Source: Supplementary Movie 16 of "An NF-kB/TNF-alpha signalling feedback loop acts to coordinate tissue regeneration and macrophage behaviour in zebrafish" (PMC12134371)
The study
The authors cut the tailfin of living, anaesthetised zebrafish larvae (about 3 days old by the main text; the methods say 2), film macrophages for about 4 h, and test what NF-kB and TNF-alpha signalling do in their behaviour.

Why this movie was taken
It belongs to a pair comparing larvae with and without mutagenesis of tnfa. Macrophages carry IkBA-SR, a non-degradable inhibitor that blocks NF-kB, driven by fms:gal4. According to the supplementary list, this larva was also injected with Cas9 and guide RNAs against tnfa; numbering in the main text is inconsistent, so it could be the uninjected partner. Magenta shows macrophages (presumably UAS:NfsB-mCherry). The injury is at the bottom. Single 3D Imaris view with a grid box; thin lines are cell tracks coloured by time (blue early, red late), already drawn in full in the first frame. The inset at lower left is a navigation view. The printed clock runs from 0:00:00 to about 3:53:26. No scale is stated.

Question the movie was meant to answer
How do macrophages move in the injured tailfin under this condition, in path and speed?

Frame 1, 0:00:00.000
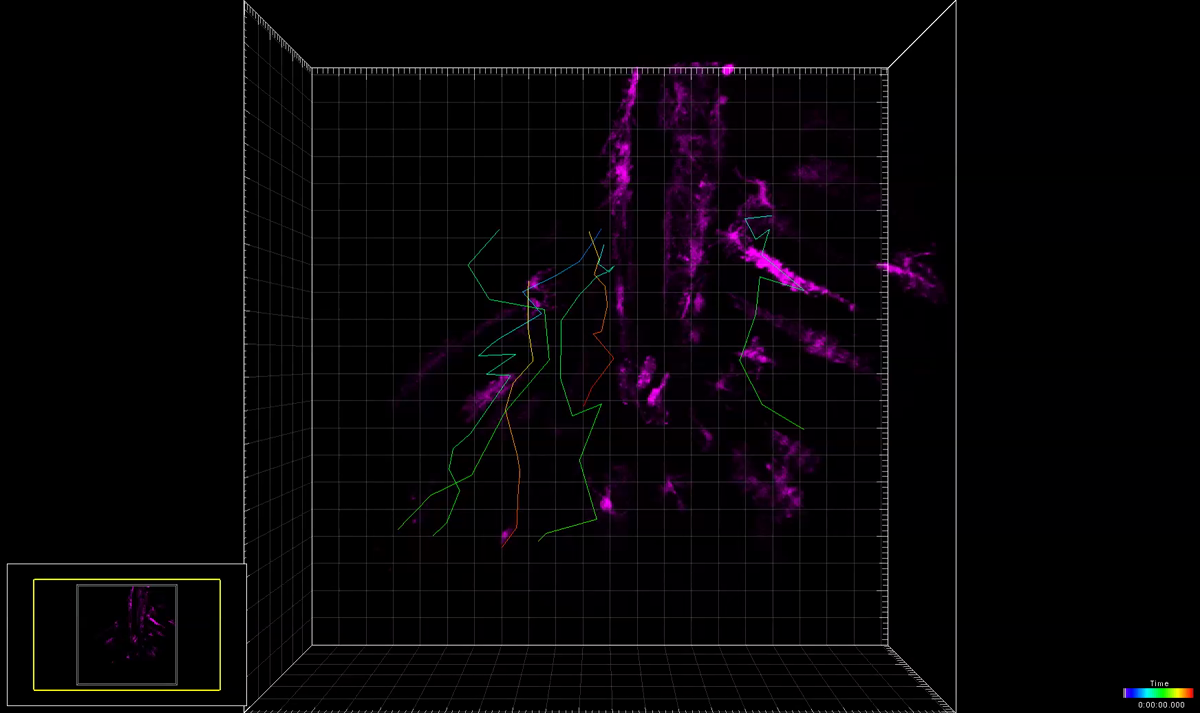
The system is the inflammatory response of a zebrafish larval tailfin after it has been cut; how long before filming the cut was made is not stated. Macrophages, the mobile phagocytes of the larva, normally leave the trunk and fin tissue, crawl toward wound cues such as hydrogen peroxide and damage signals, clear debris, and adjust inflammation and regeneration. TNF-alpha is one of their signals. When it binds its receptor, IkB is normally degraded, freeing NF-kB to enter the nucleus and switch on inflammatory genes, including tnfa. Here IkBA-SR cannot be degraded, so NF-kB should stay blocked in fms-expressing cells, and tnfa is probably mutated as well. The test is whether these macrophages still migrate normally.

At time zero, labelled cells lie mainly along the trunk axis and scattered in the fin, with only a few small ones near the wound side and no dense cluster there. Some are compact or branched, as macrophages are; the long bands along the trunk and obliquely across the fin may include other fms-expressing cells, such as xanthophores, or autofluorescence. The pre-drawn tracks are a preview, not movement seen yet: their time coding runs largely woundward, with zigzags and reversals, and some begin only late.

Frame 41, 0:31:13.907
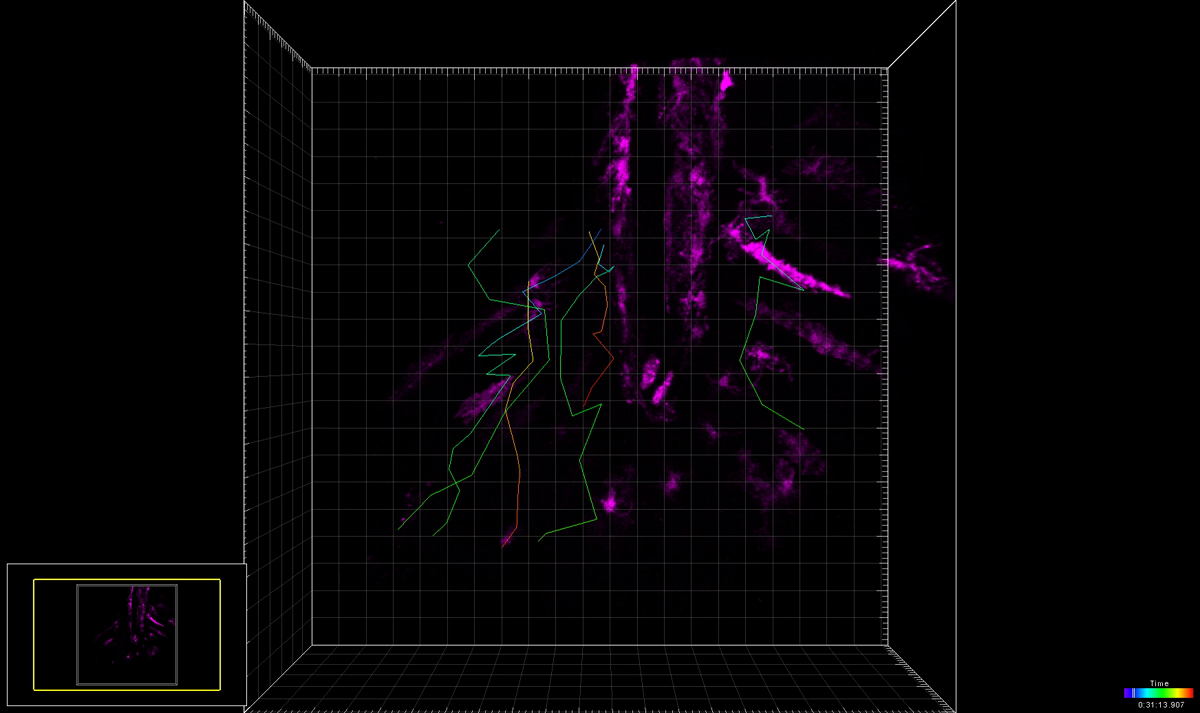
Wound recruitment has not visibly begun in this first half hour. The labelled cells near the trunk tip and in the fin hold their positions, no new cluster forms toward the cut, and the few small cells already on the wound side stay there. The branched cell at the outer fin margin rearranges its processes slightly while its body stays put, so it is probably probing its surroundings without crawling. At the trunk edge farthest from the wound, one bright patch brightens and fades, which could be a cell shifting at the limit of the imaged volume.

The trunk and oblique fin bands keep their shape and place, which favours stationary fms-expressing cells or autofluorescence over migrating macrophages. A slow start need not reflect blocked NF-kB or loss of TNF-alpha: in other larvae, macrophages accumulate at wounds over hours, generally later than neutrophils. The pre-drawn tracks agree, as only one has a clearly early segment, and I cannot match a distinct cell to it here.

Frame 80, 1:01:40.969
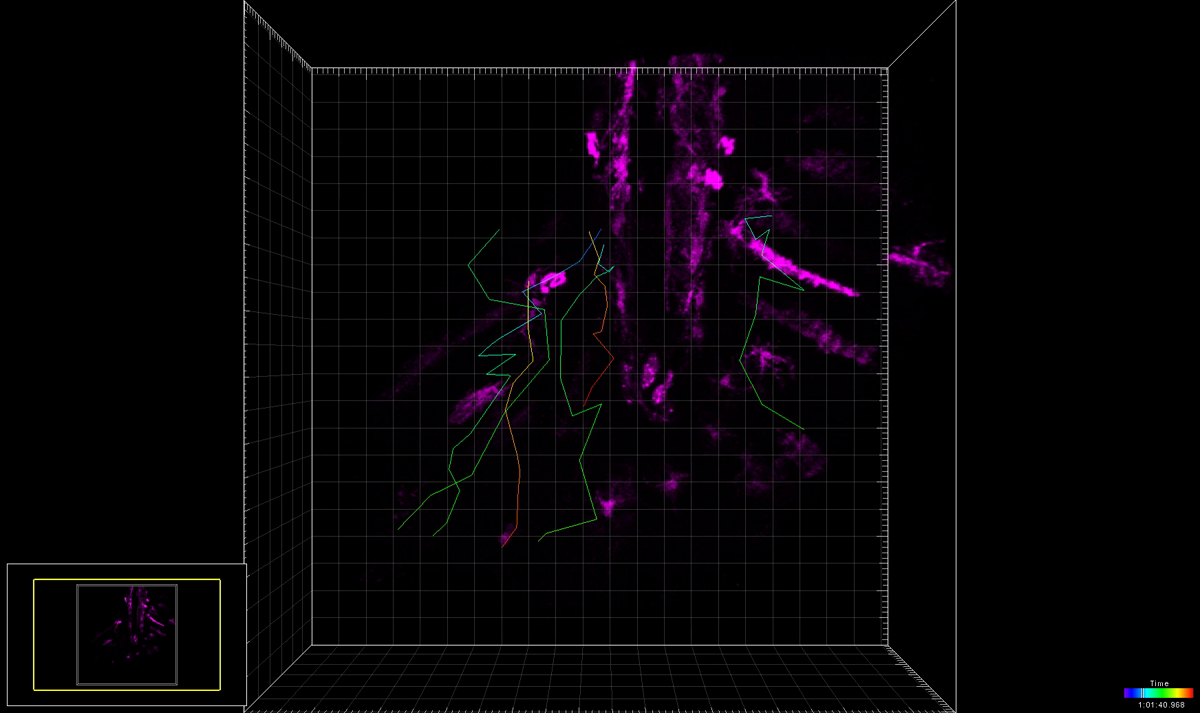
Macrophage recruitment has now begun: mobile cells are crawling down both flanks of the trunk toward the injured end. On one flank, a bright cell emerges beside the trunk band at about 0:42, steps into the fin and moves obliquely woundward along the earliest track, about three and a half grid squares in 20 minutes; a second cell appears behind it. On the other flank, the patch I noted at the trunk edge proves to be a cell that elongates, then advances tailward with another following.

These travellers are compact and change shape, whereas the branched cells, bands and small wound-side cells stay put. They probably come from more anterior tissue, responding to wound signals. Their compact form does not reveal the migration mode: in zebrafish embryos, macrophages move through matrix in a mesenchymal way while passing through round, amoeboid, star-like and elongated shapes (PMC8115330). The dark centre in the leading cell could be a vacuole or a folded cell body.

None has reached the wound. If these cells express IkBA-SR as intended, blocking NF-kB does not abolish their motility or woundward bias; whether it slows them needs the partner movie.

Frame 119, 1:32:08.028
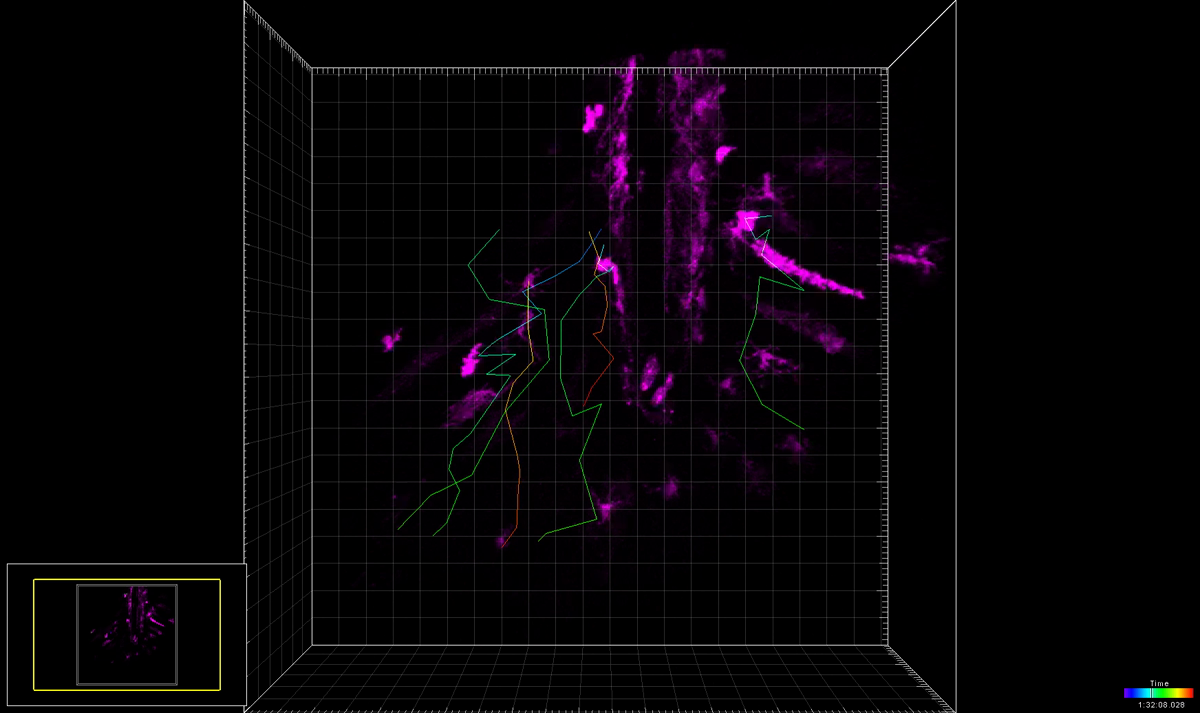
The recruited macrophages keep crawling, but in bouts: a run, then a stall. The leading cell in the fin doubles back near its branched neighbour, lingers, then stretches out and runs obliquely, netting about four grid squares in half an hour. Its dark centre is gone within minutes, so a transient fold in the cell body now seems likelier than a lasting vacuole. The second cell travels faster at first, about three or four squares along the trunk edge in ten minutes, then slows sharply and rounds up. A third appears higher up and hovers.

On the other flank, the leading cell elongates off the trunk, reaches the branched cell and oblique band, and stays there, reshaping. It may be sampling a resident cell or held by tissue structure; contact cannot be proved in this view.

A small cell also appears at the outer fin, and none has reached the wound. Such stop-and-go searching is common in macrophages, so it cannot yet be blamed on blocked NF-kB or lost TNF-alpha.

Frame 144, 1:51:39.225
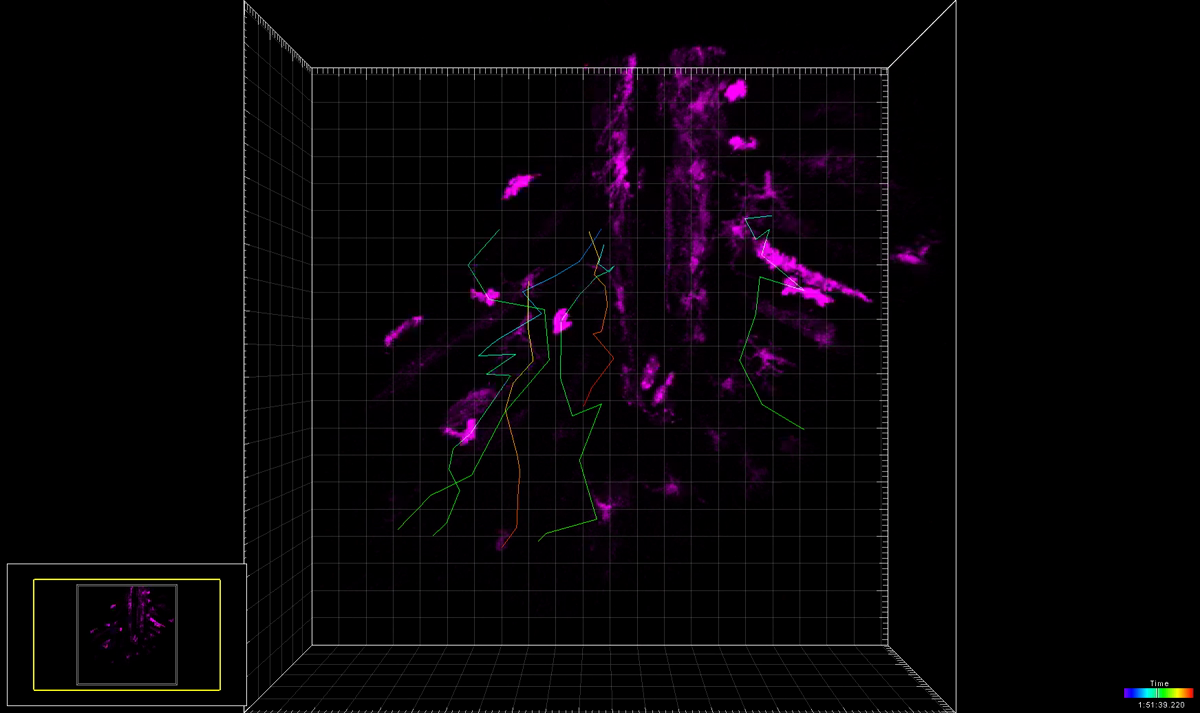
Macrophage recruitment is broadening, as stalled cells resume running and new ones join from the anterior side. In the fin, the leader zigzags in place for most of the interval, then runs just over two grid squares woundward past the oblique patch. The second cell lingers at the trunk edge, then breaks away by two to three squares. The hovering third cell sets off obliquely into the fin. A fourth appears beside it and overtakes it, covering about five squares in 15 minutes. Positions update only about every five minutes, so real paths may be longer.

On the other flank, the lead cell leaves the branched cell, which stays behind, so their association was temporary. It then stretches along the oblique band, perhaps guided by the tissue there. Another cell enters anteriorly, while the one ahead of it only reshapes.

Pauses thus look like reversible searching rather than arrest. None has clearly reached the cut, but if IkBA-SR is active, these cells still polarise and run without normal NF-kB signalling.

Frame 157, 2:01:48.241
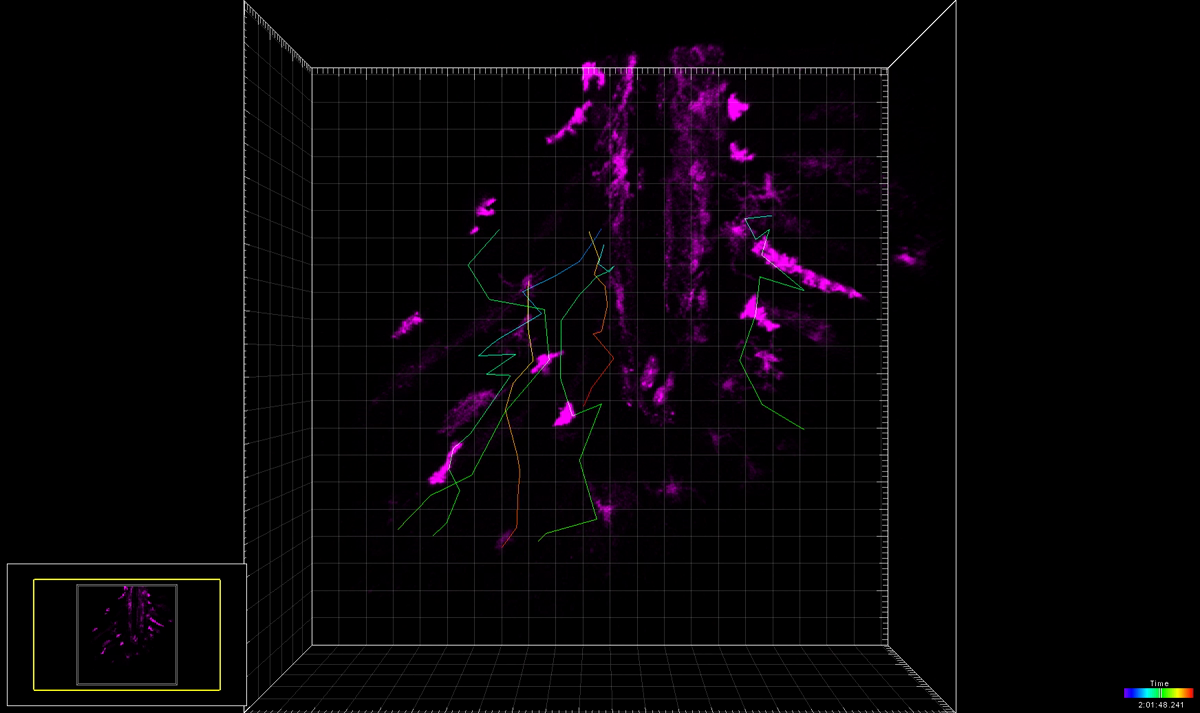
The macrophages are now in a sustained woundward phase, though each takes its own route. In about ten minutes, the second fin cell stretches out and runs more than three grid squares toward the injury, then becomes compact. The leader elongates and advances less than two. The cell that had overtaken the third turns sharply: it first crosses the fin toward the trunk, then heads woundward, about two squares each way. Its heading is thus re-set between steps, probably as new protrusions win out, rather than locked to one gradient.

On the other flank, the lead cell backs about two squares along the oblique band toward the trunk, then drops woundward. The band stays behind intact, so it is a separate structure and did not trap the cell.

Two more cells enter along the anterior trunk edge, one becoming strongly elongated. The third cell's signal shrinks and splits, probably from thin connections or depth changes; cell damage cannot be excluded. Recruitment thus continues despite the intended NF-kB block, with no visible arrival at the cut.

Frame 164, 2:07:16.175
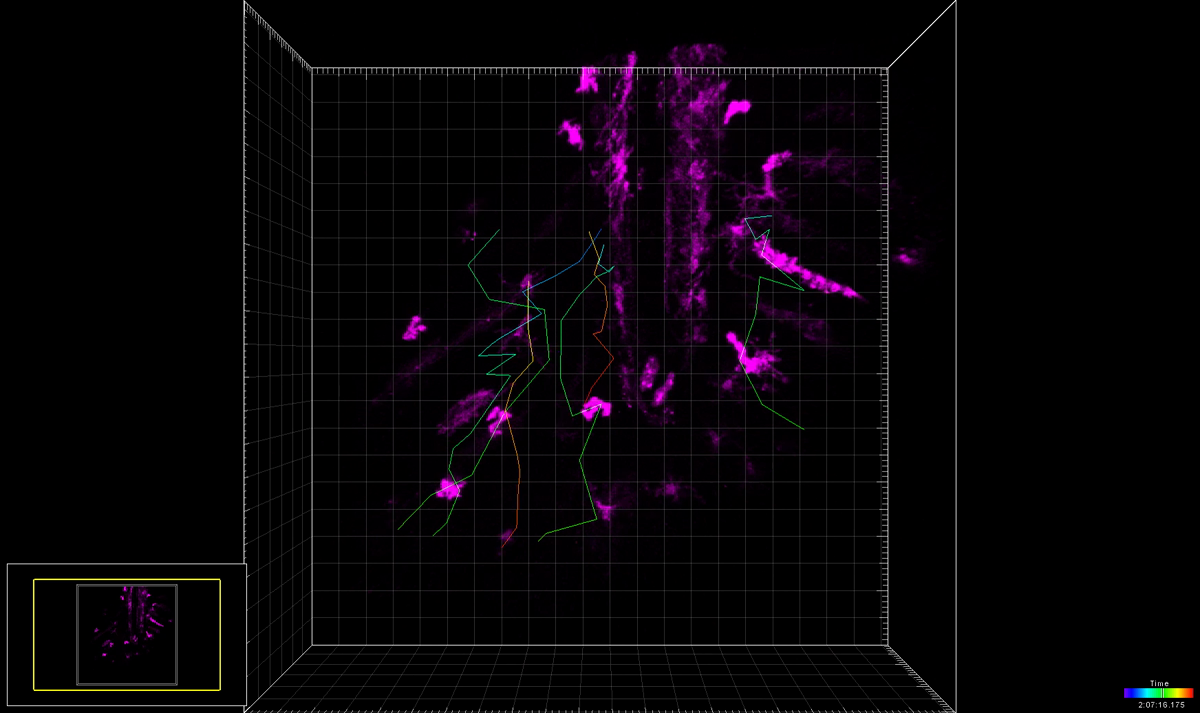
The macrophages keep moving woundward, but most are changing from stretched running forms to compact, ruffled ones, as cells do when they retract their rear and choose a new front. In about five minutes, the fin leader rounds up with only about one grid square of progress. The second cell folds and turns sideways toward the trunk by about one square. The overtaking cell instead covers almost three squares obliquely woundward and forks, probably extending competing protrusions.

On the other flank, the lead cell drops over one square and overlaps a small resident cell, trailing an extension. Its follower leaves the trunk edge and meets the branched cell, much as the leader did, so both may use a shared tissue route or sample resident cells.

The third cell has dwindled to faint specks. That argues against a thinly connected intact cell; it may have left the imaged depth or fragmented. No cell has clearly reached the cut.

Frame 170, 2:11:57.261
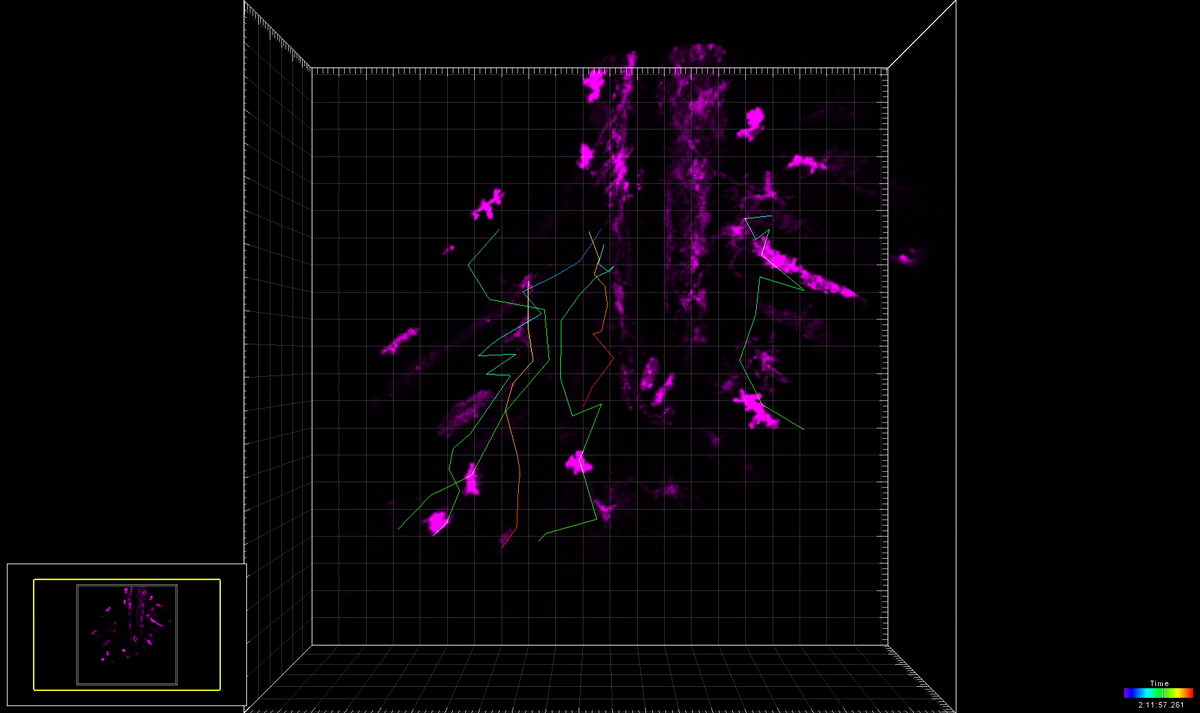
The compact, ruffled macrophages of the last note have picked new fronts, mostly toward the wound, so rounding up was a brief re-polarisation step rather than a stop. In one imaging step of about five minutes, the overtaking cell advances almost three grid squares, the second fin cell about two and the leader just over one. The leader now lies level with the small wound-side cells, but the wound edge is unlabelled, so arrival cannot be confirmed.

On the other flank, the lead cell moves two squares on, leaving the small resident cell intact. Its follower detaches from the branched cell and turns outward into the fin, so both contacts were temporary, with no sign of engulfment.

A bright, branched macrophage appears beside the third cell's faint specks. It may be that cell returning to the imaged depth or a newcomer, which weakens the case for fragmentation. More anterior cells shift by a square or less, so runs are not synchronised.

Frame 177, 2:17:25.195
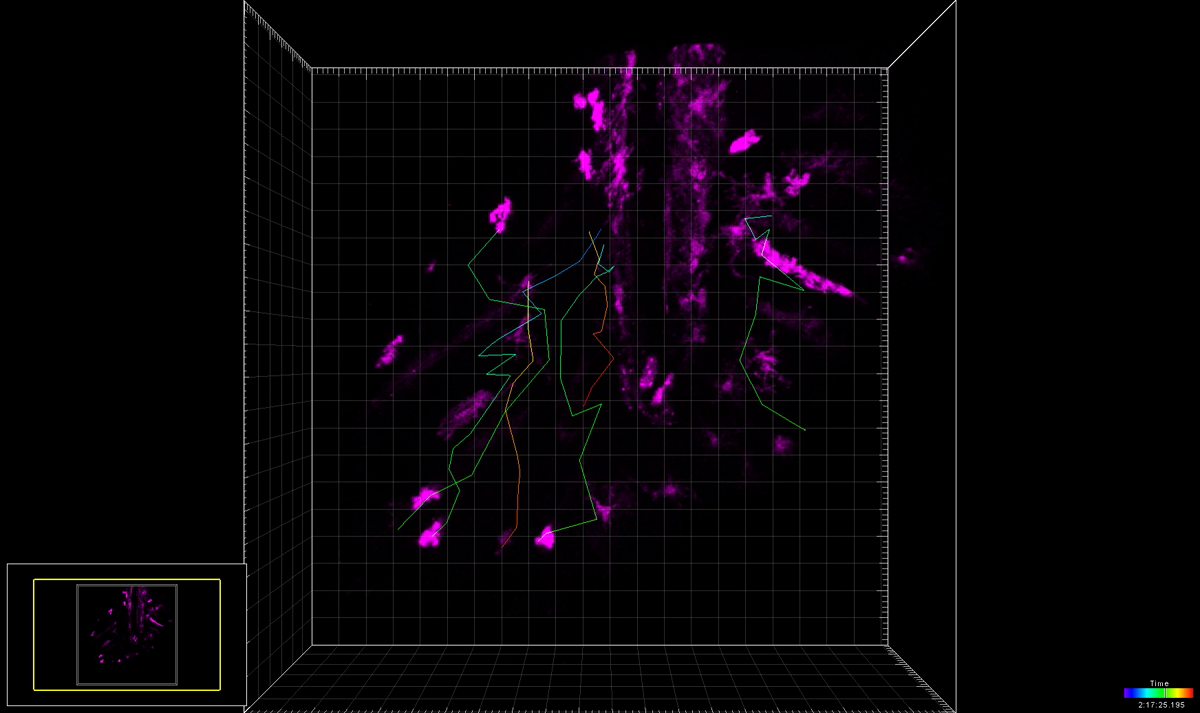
The front-running fin macrophages are drawing level along a common line at the injured end, and the leader has nearly stopped there, probably because they are nearing the wound margin. Over about five minutes, the second cell nets about three grid squares woundward with a sideways shift, the overtaking cell nearly two toward the outer fin, and the leader only about half. No labelled cell lies beyond this line and several pre-drawn tracks end near it, but the edge is unlabelled, so arrival remains an inference.

On the other flank, the large lead cell vanishes within one imaging step, and only a faint spot appears nearby. It most likely left the imaged depth; rapid lysis is possible, but no debris cloud appears. Its follower turns back toward the branched cell.

The third cell's specks drift outward while the bright macrophage beside them moves trunkward, which favours a newcomer. A second bright lobe or cell at the anterior trunk edge suggests entry continues.

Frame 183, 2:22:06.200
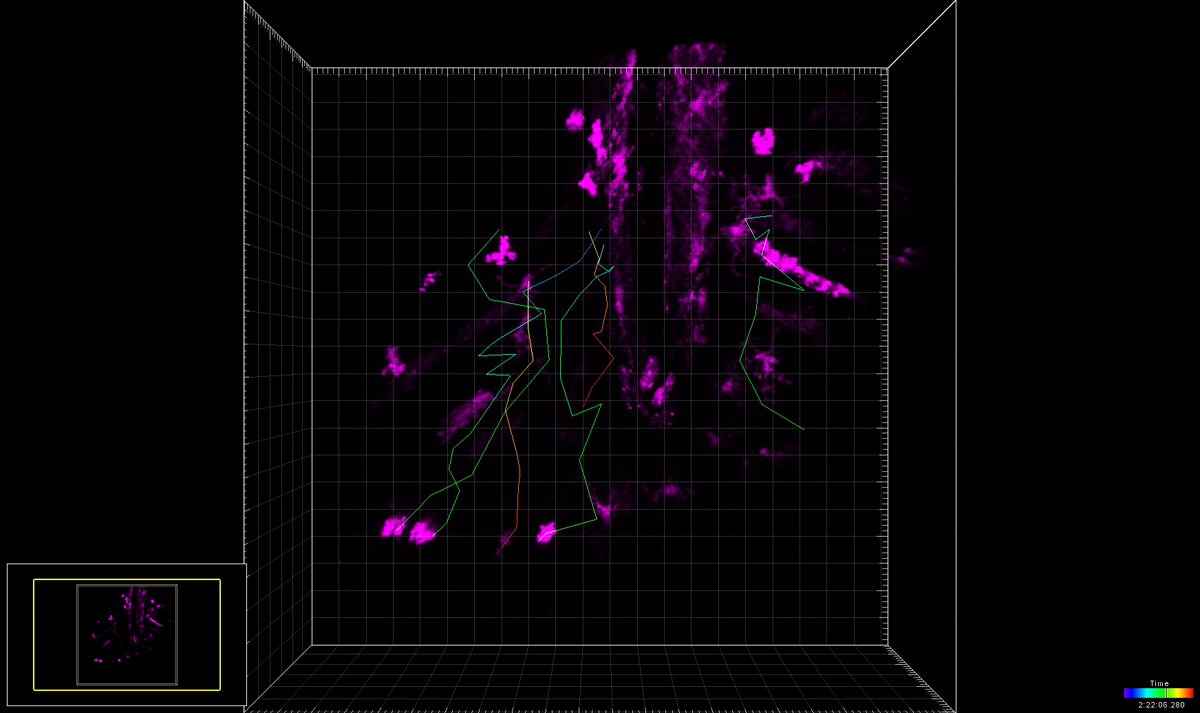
The front-running macrophages have now lined up near the injured end, but probably not at the edge itself: the faint background signal of the tail tissue continues roughly one and a half to three grid squares beyond them before it ends. In this one imaging step the overtaking cell advances about one and a half grid squares and settles beside the leader. The leader and the second cell, already on that line, move less than half a square and stay compact. They may be switching from travelling to local probing, but a pause is equally possible, and with no wound label the edge stays approximate.

Cells further back are still searching. The bright macrophage beside the third cell's specks turns woundward by over a square and extends three lobes, as if testing competing fronts. The specks brighten as a broken chain, consistent with a thin cell re-entering focus or with fragments. The two lobes at the anterior trunk edge separate, so they are two cells, and both shift tailward.

On the other flank, the vanished lead cell does not return and the faint spot near its last position shrinks. Its follower moves outward and slightly anteriorly, while a more anterior cell rounds up.

